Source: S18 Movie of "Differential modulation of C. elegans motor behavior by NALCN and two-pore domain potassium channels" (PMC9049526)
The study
The authors use mutants and transgenes to ask how two-pore domain potassium (K2P) channels, which let potassium leak out of cells, and the NALCN channel, which lets sodium and other cations in, affect body posture and crawling. They score body curvature and the body bends made after a gentle touch with a worm pick.

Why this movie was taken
It belongs to a test of genetic interaction between two K2P genes. The worm is a double mutant, with a loss-of-function mutation in twk-2 and a presumptive gain-of-function mutation in twk-40 (from the text, mac505, L159N in the TWK-40a channel). It is the 'Backward' movie; a companion 'Forward' movie shows the same genotype. In this assay the head of a young adult on an agar plate is touched and backward body bends are counted until it stops or goes forward. Single view, no fluorescent marker. Frame interval and scale are not stated.

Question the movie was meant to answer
How does a worm of this genotype move, if at all, after a touch to the head, and what posture does its body take?

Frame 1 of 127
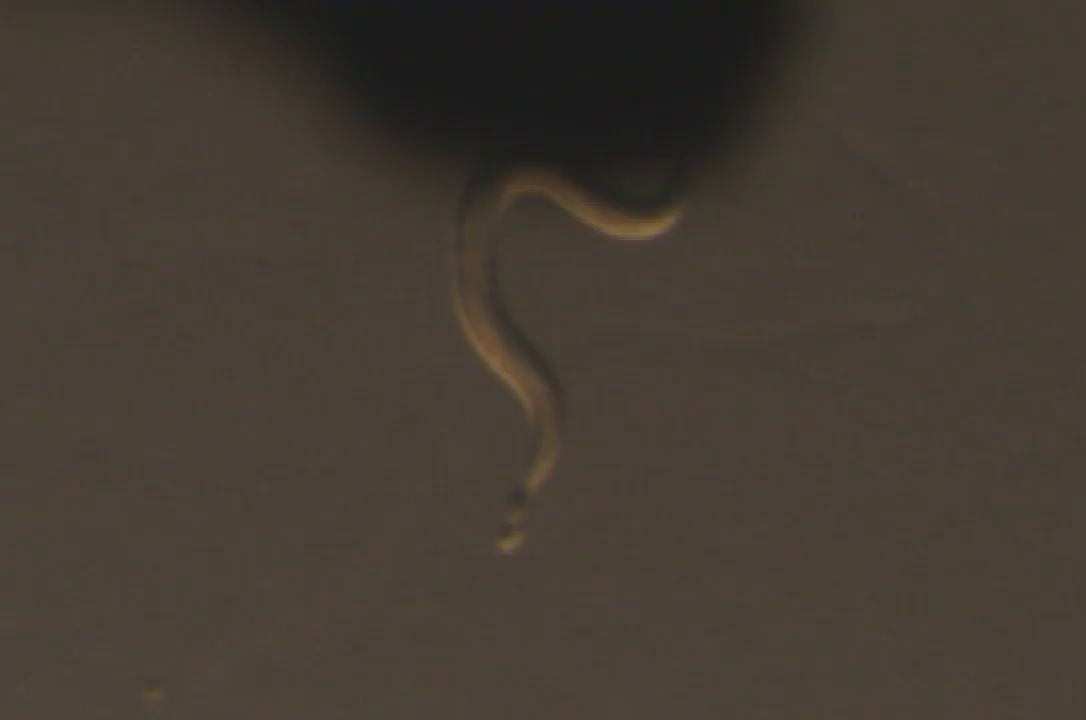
A young adult worm's escape circuit is about to be tested. In wild-type *C. elegans*, touch receptor neurons in the anterior body (ALM, AVM) signal to command interneurons, including AVA and AVD. These recruit A-type motor neurons, which excite body-wall muscle on one side while GABAergic D-type neurons relax the other, so bends travel from tail to head and push the animal backward. Each neuron's readiness to fire depends on its resting leaks: K2P channels let potassium out and hold the membrane negative, whereas NALCN lets cations in and depolarises it. An activating TWK-40 mutation should therefore quiet the cells that express it, and the test here is what a head touch evokes when TWK-2 is also lost.

For now the worm holds alternating bends: a deep one beneath the dark, out-of-focus object, probably the pick, and shallower ones toward both ends. Muscle on opposite sides is evidently shortened in different segments, or the body is keeping the shape of its last movement; one frame cannot separate active tone from passive shape. Nor can it show whether contact has occurred. The end beside the pick is presumably the head, given the assay, but its anatomy is not resolved.

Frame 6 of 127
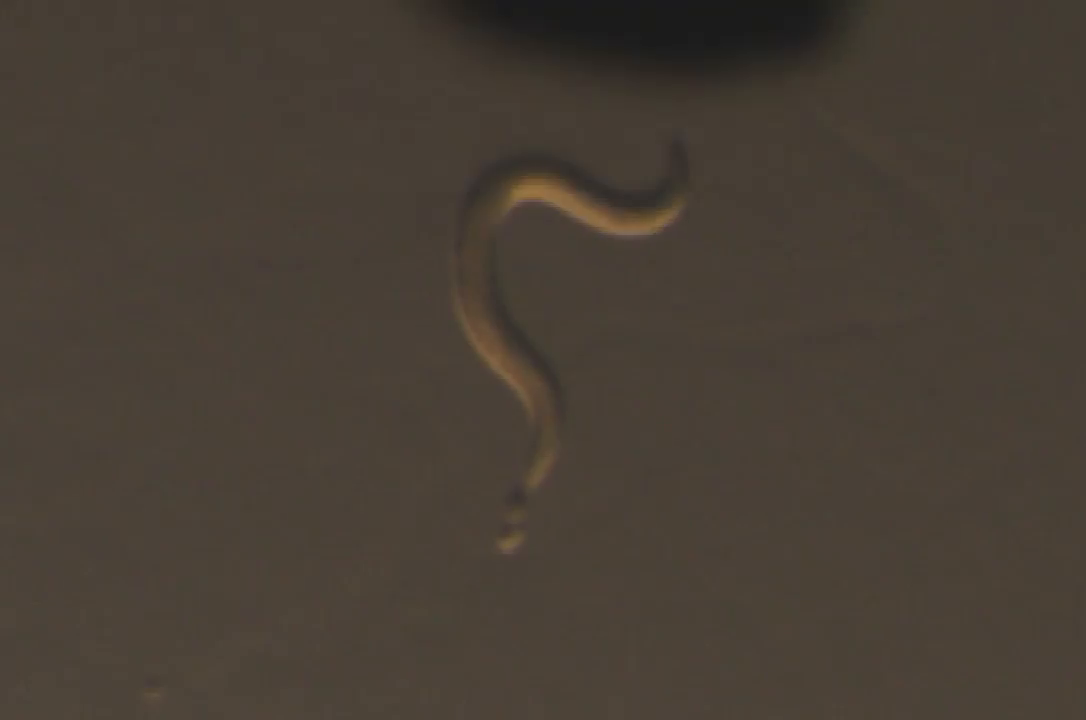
The worm has not started a reversal: the body bends keep their depth and their place along the body while the pick draws back. A travelling wave would need muscle to shorten in one segment after another, and no such sequence appears, so the motor circuit is producing no visible crawling output. The first five frames are repeats of one image, however, so this stillness spans only a single real step and may be no more than a brief pause. It would fit command or motor neurons held too negative by extra potassium leak through TWK-40. It would fit equally well if the head had not yet been touched, since contact is not visible.

With the pick gone, the worm's nearer end is exposed, curling into a narrow tip. Both ends look slender at this resolution, and no pharynx is resolved, so my earlier assignment of this end as the head remains unconfirmed. The stronger contrast along the upper bend reflects the pick no longer shading it, not a change in muscle.

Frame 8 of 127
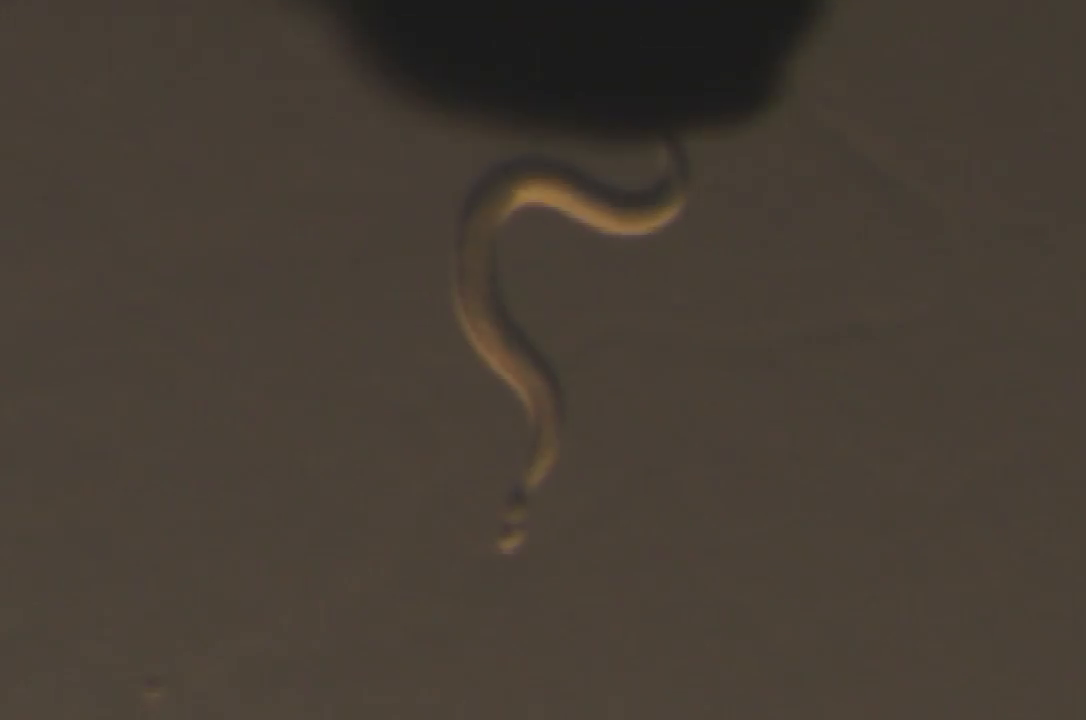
The worm still launches no reversal as the pick comes back over its nearer tip. Between frames 7 and 8 only that tip changes, leaning slightly toward the inside of its curl where it meets the pick's edge. The rest of the body keeps the same bends in the same places, so no contraction wave has spread from the tail and the body has not been pulled away.

The lean could be a push from the pick or a small contraction of local muscle, though the pick's blurred edge also alters how the tip looks. If this is the head and contact is real, the stimulus lands near the nose, where in wild type ASH and FLP sensory neurons, as well as the body touch receptors, drive the backward command interneurons. Whether these sensory cells fired cannot be seen. With contact possibly only one frame old, the stillness does not yet show a failed response; the next frames will be more telling.

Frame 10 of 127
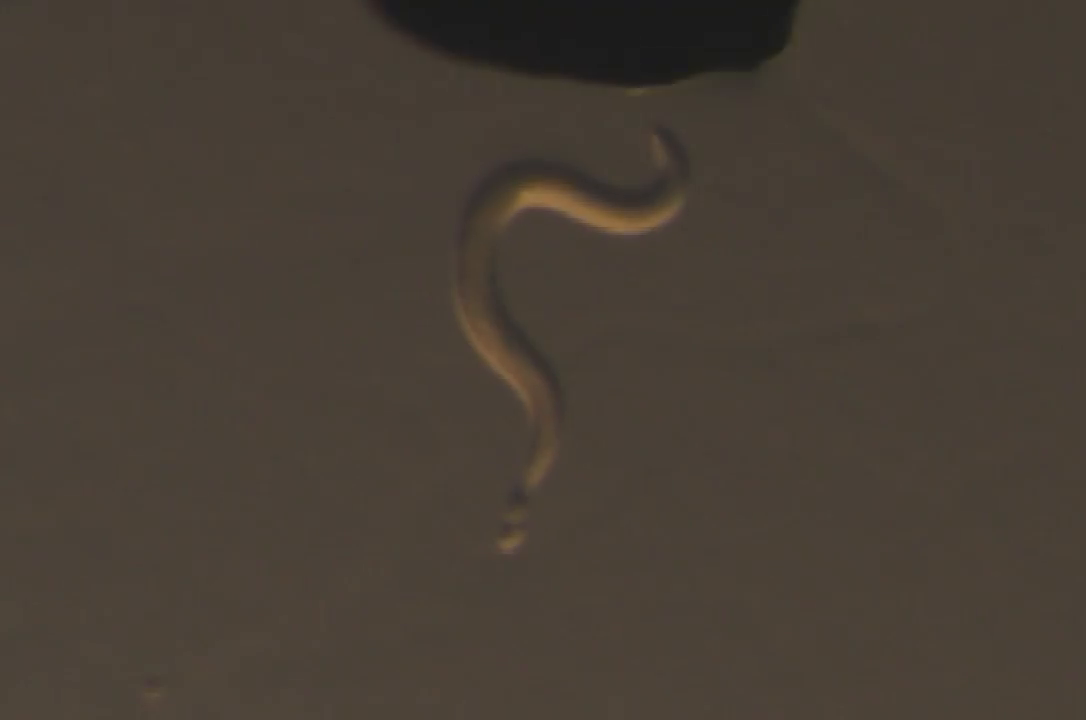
The worm still makes no reversal: as the pick pulls away again, the body bends stay at the same depth and place and the far end does not shift. Only the presumed head moves. With the pick clear of it, its tip leans further toward the inside of its curl than when it was last fully exposed, by a few hundredths of a body length. Nothing is holding it there, so local muscle on the inside of the curl is probably shortening, while no propagating bend reaches the body.

This weakens my suggestion of contact at frame 8. The pick's edge was blurred then and is sharp now, so it was probably hovering above the worm and has only now come close to the agar plane. The touch may therefore still be to come, and the still body is better read as a pause before stimulation than as a failed escape. Extra potassium leak through TWK-40 holding AVA or body motor neurons below threshold would fit a quiet body with a moving head, but a normal pause is not excluded.

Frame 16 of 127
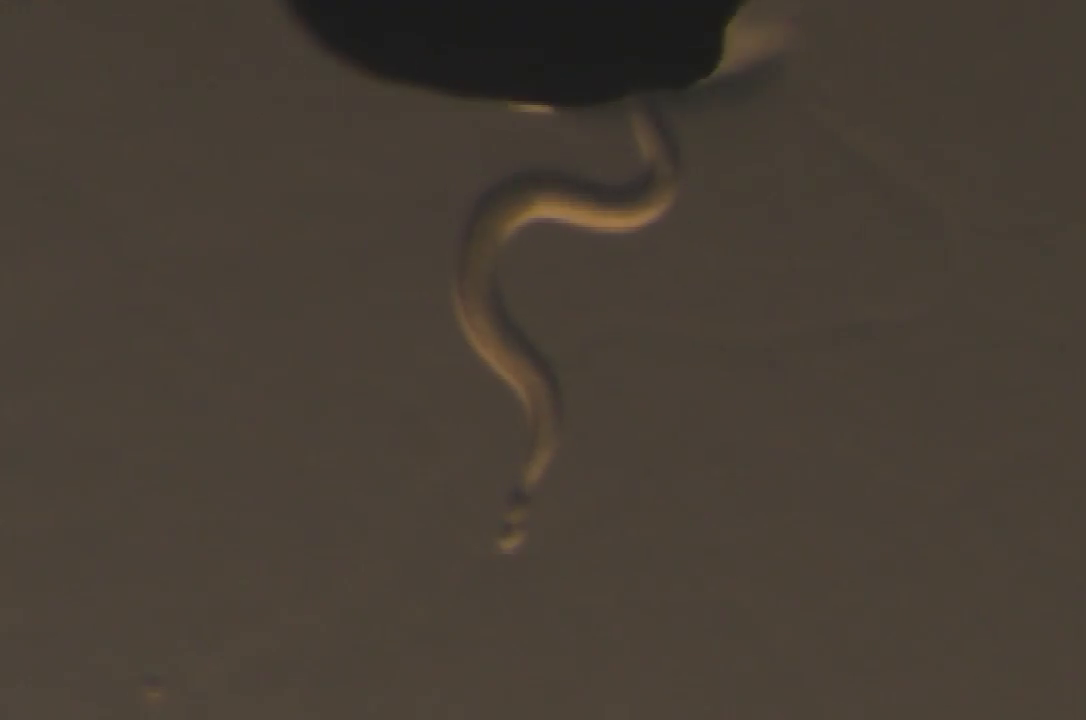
The worm moves more clearly, but only at the end beside the pick: its tip reaches out and leans further toward the inside of its curl over several frames, the exposed tip growing from about a tenth to a seventh of body length before the pick advances over it at frame 16. Because the reaching begins while a gap is still visible, it is probably not a direct push. Local muscle shortening on the inside of the curl, with the neighbouring bend giving up some slack or the tip settling onto the agar, would explain it, though a fluid film drawing the tip toward the pick cannot be excluded. In wild type, head muscles have their own motor neurons and can swing the head independently of the body, so this modestly supports that end being the head.

At frame 16 the neighbouring bend flattens slightly, which could be passive yielding to the pick. The pick's edge is now sharp and a relief mark shows on the agar beside it, so it is probably at the surface. The posterior bends and far end stay in place, so no tail-to-head wave has begun. Local movement means the worm is not wholly immobile; if contact occurs at frame 16, the escape circuit has had almost no time to answer.

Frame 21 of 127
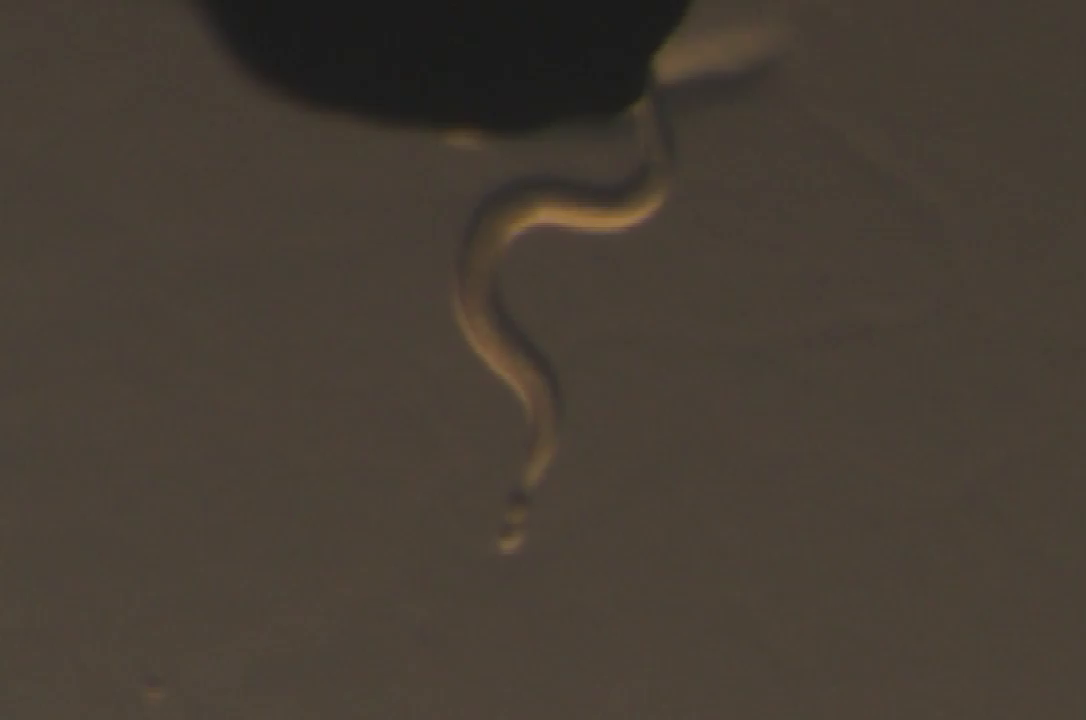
The worm still produces no reversal, although the pick has now overlapped its nearer end for several frames while sliding sideways. Only the adjacent segment changes: it swings to a straighter angle and the neighbouring bend shifts slightly inward, mostly in the last two frames as the pick moves. That timing suggests passive displacement. Yet the exposed part beside the pick does not simply follow the pick's direction, so some active uncurling is possible.

The deep mid-body bend and the far end hold still, so A-type motor neurons are not driving a coordinated tail-to-head wave. If this is true contact with the head, the failure now looks more meaningful than at frame 16, and TWK-40-mediated hyperpolarisation of AVA or motor neurons, unrelieved by loss of TWK-2, would fit. Weak sensory drive remains an alternative: in other work, touch receptor neurons respond mainly to the onset and removal of force, and the pick may only overlie the worm.

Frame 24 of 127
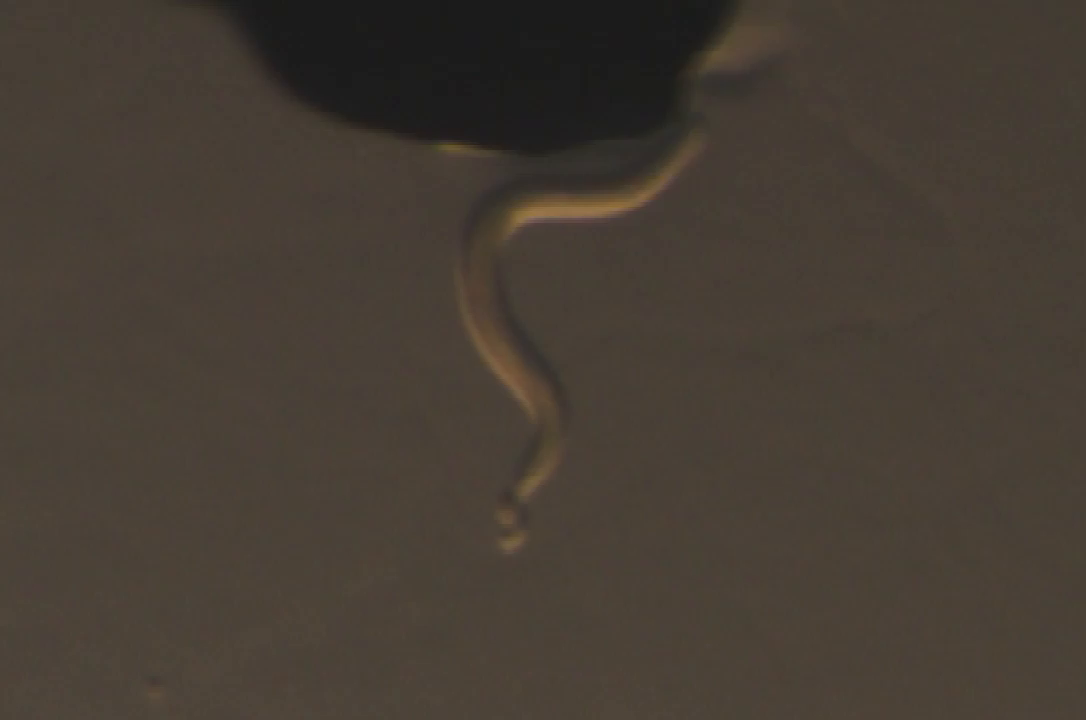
The worm's anterior bend opens as the pick slides further along it, and for the first time the far end shifts too. The exposed segment beside the pick holds steady at first, then swings from a steep hook into a shallow, nearly straight line. It moves in the same direction and over the same frames as the pick, so dragging or pushing of a compliant body is the simplest explanation. This weakens my earlier suggestion of active uncurling here.

Only in the last frame does the narrow far end move slightly toward the granular material next to it. That could be the first small backward slip of a reversal, or force from the pick passed along the body. The mid-body bend keeps its place on the agar and most of its depth, but this does not argue against a reversal: a crawling worm slips through bends that stay nearly fixed on the surface. Whether A-type motor neurons have begun to drive successive segments therefore cannot be told from one small step, and movement after the pick leaves would be a cleaner test.

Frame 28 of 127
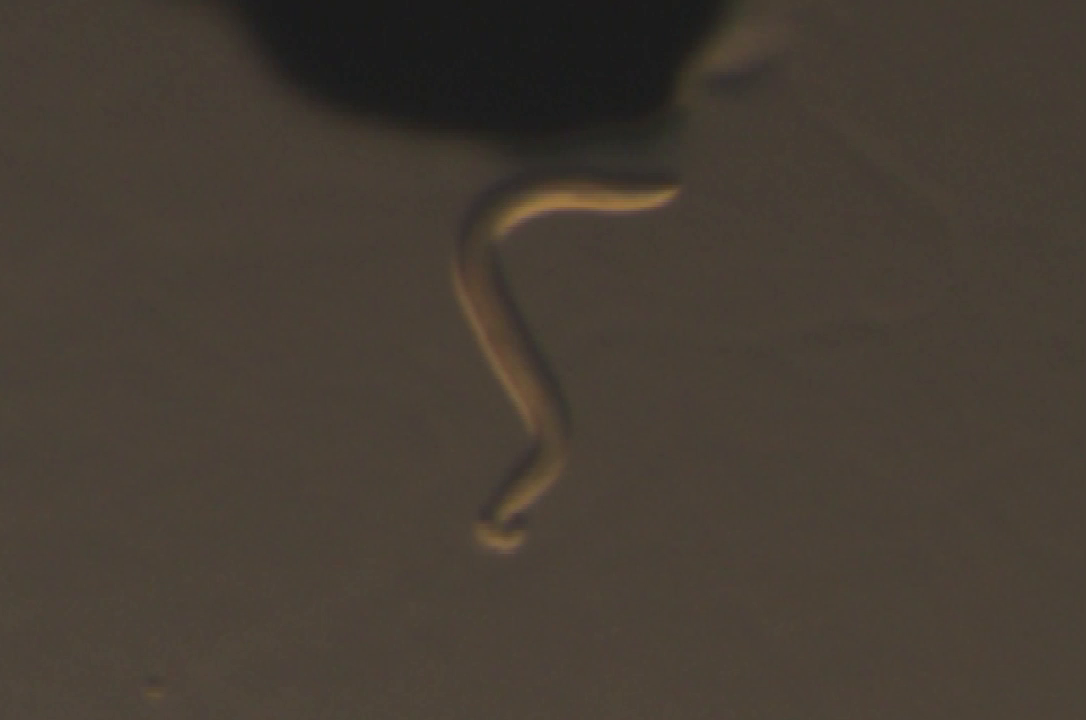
The worm is now backing away: its nearer end slides out from under the pick while its narrow far end pushes into the granular material and shifts it. Both ends move together in the same direction along the body while the pick stays almost still, so an active reversal is more likely than pushing. The retreat is already visible by frame 26, before the pick lifts out of focus at 28, so removal of the pick did not start it. It also strengthens the case that the pick-side end is the head.

The two main bends stay roughly fixed on the agar as the body slips through them, and more body now lies beyond the rear bend. Relative to the body, those bends are therefore travelling toward the head, as expected if A-type motor neurons excite successive segments.

The backward circuit can thus still be recruited despite the presumed extra TWK-40 leak. The retreat so far is only a small fraction of body length, and TWK-2's contribution cannot be judged without the single mutant.

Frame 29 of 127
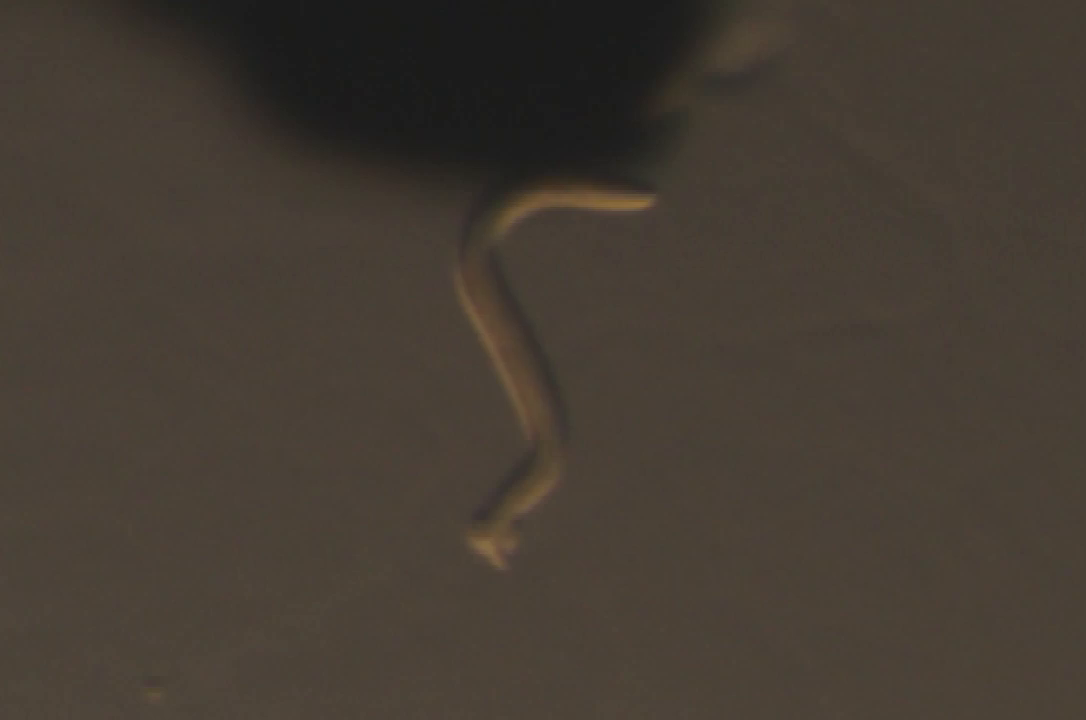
The worm keeps reversing: its presumed head withdraws along the body's own line by roughly a twentieth of body length in this single frame step, while the tail pushes further into the granular material and displaces it. The anterior and mid-body bends stay almost fixed on the agar, so the body is still slipping through them and the bends are still moving headward along it. That is what A-type motor neurons would produce by exciting muscle segment after segment, probably under AVA drive.

The pick has swung back over the outside of the anterior bend, moving partly in the same direction as the head, so some of the head's shift could be dragging. The tail's advance around a bend that holds its place is harder to explain that way. The withdrawn tip now looks blunter and straighter, which slightly favours it being the head. No complete backward body bend has yet been made, so the strength of the response remains open.

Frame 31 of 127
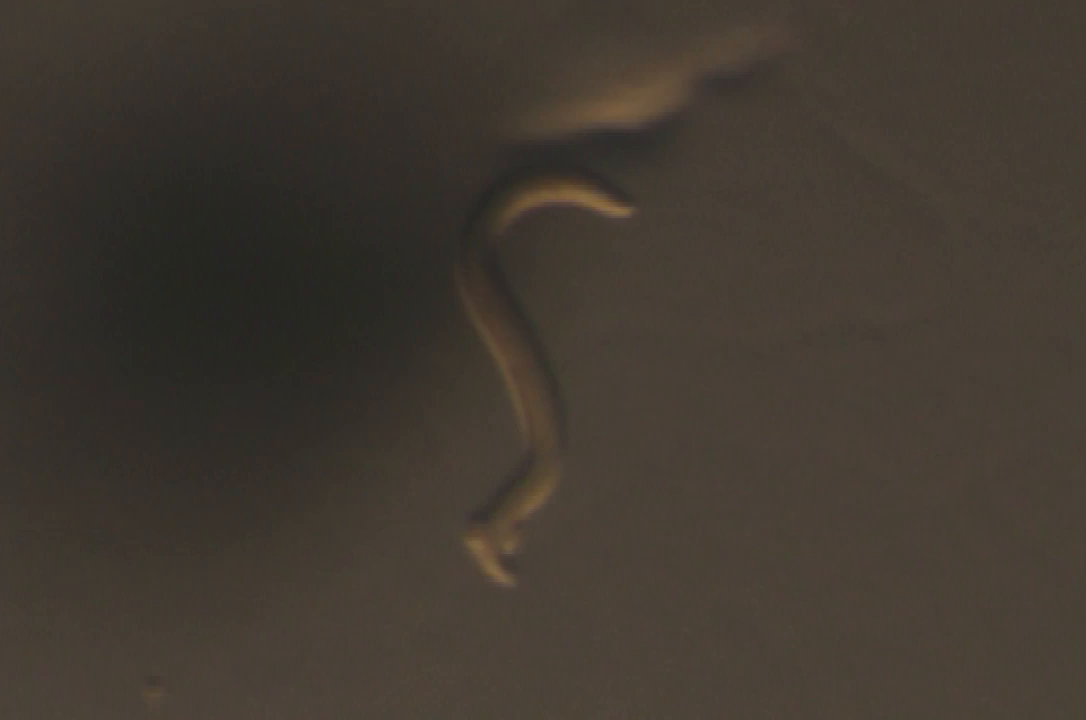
The worm keeps reversing with the pick now lifted well clear, so dragging can no longer explain the retreat and the drive must come largely from its own muscle. The presumed head draws back a little further while the main bends hold their place on the agar. At the rear, the tail has pushed through the granular material, leaving one clump on each side of the body, and its narrow tip reaches beyond them and turns the opposite way from the body just in front. This looks like a new bend starting at the tail, as A-type motor neurons should produce when they alternate muscle on the two sides. The clumps belong to the agar, so they also mark how much body slips past.

The head also curls inward, off its previous straight line. Head motor neurons or the headward-moving bend could cause this, though recoil after the pick's release is possible. All the change comes in the last frame step; the pick was also motionless in the one before, so that stillness may be a repeated frame rather than a pause.

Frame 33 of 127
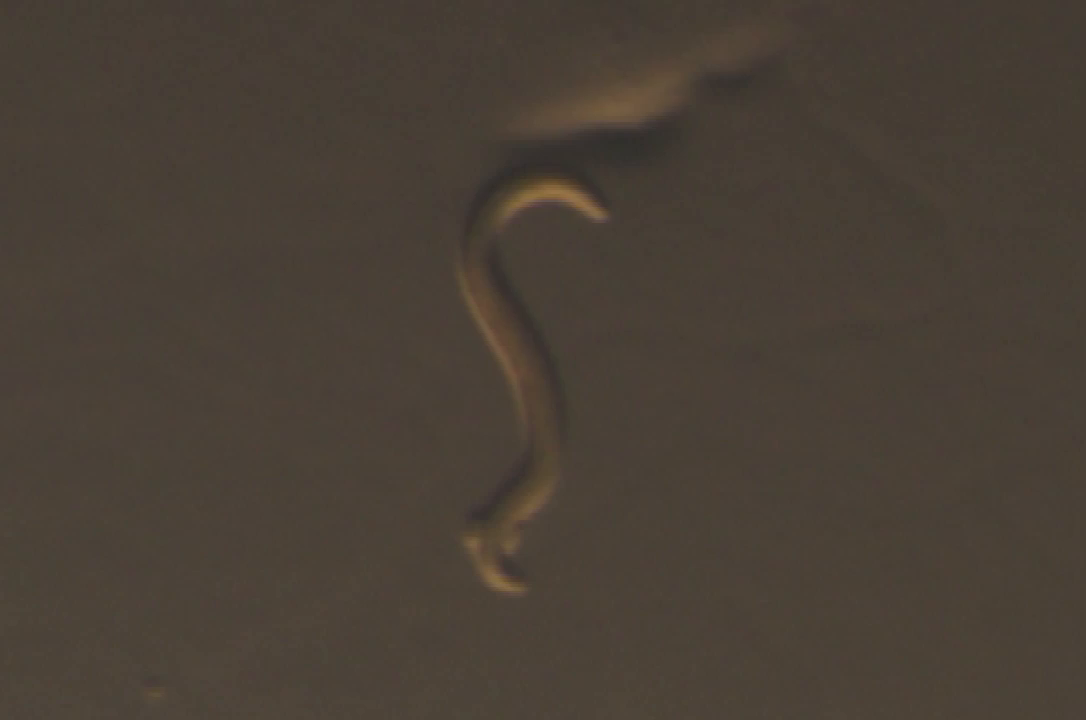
The worm keeps backing up after the pick has left the view, so the escape is now sustained by its own circuit and muscle rather than by continuing contact. The presumed head withdraws by roughly another twentieth of body length into the anterior bend, while the main bends stay nearly fixed on the agar. This makes elastic recoil after the pick's release a less likely explanation for the retreat.

At the tail, the narrow tip extends and curves into a clearer hook, strengthening the reading of a new bend beginning there. A-type motor neurons would excite muscle on the inside of that hook, probably with D-type neurons relaxing the opposite side. The front curls more tightly as the head enters the existing bend, so separate head-muscle activity is not required.

Whatever potassium leak TWK-40 adds, it has not stopped this backward output. The worm and pick were again unchanged at frame 32, probably a repeated frame, so the uneven steps do not show halting movement.

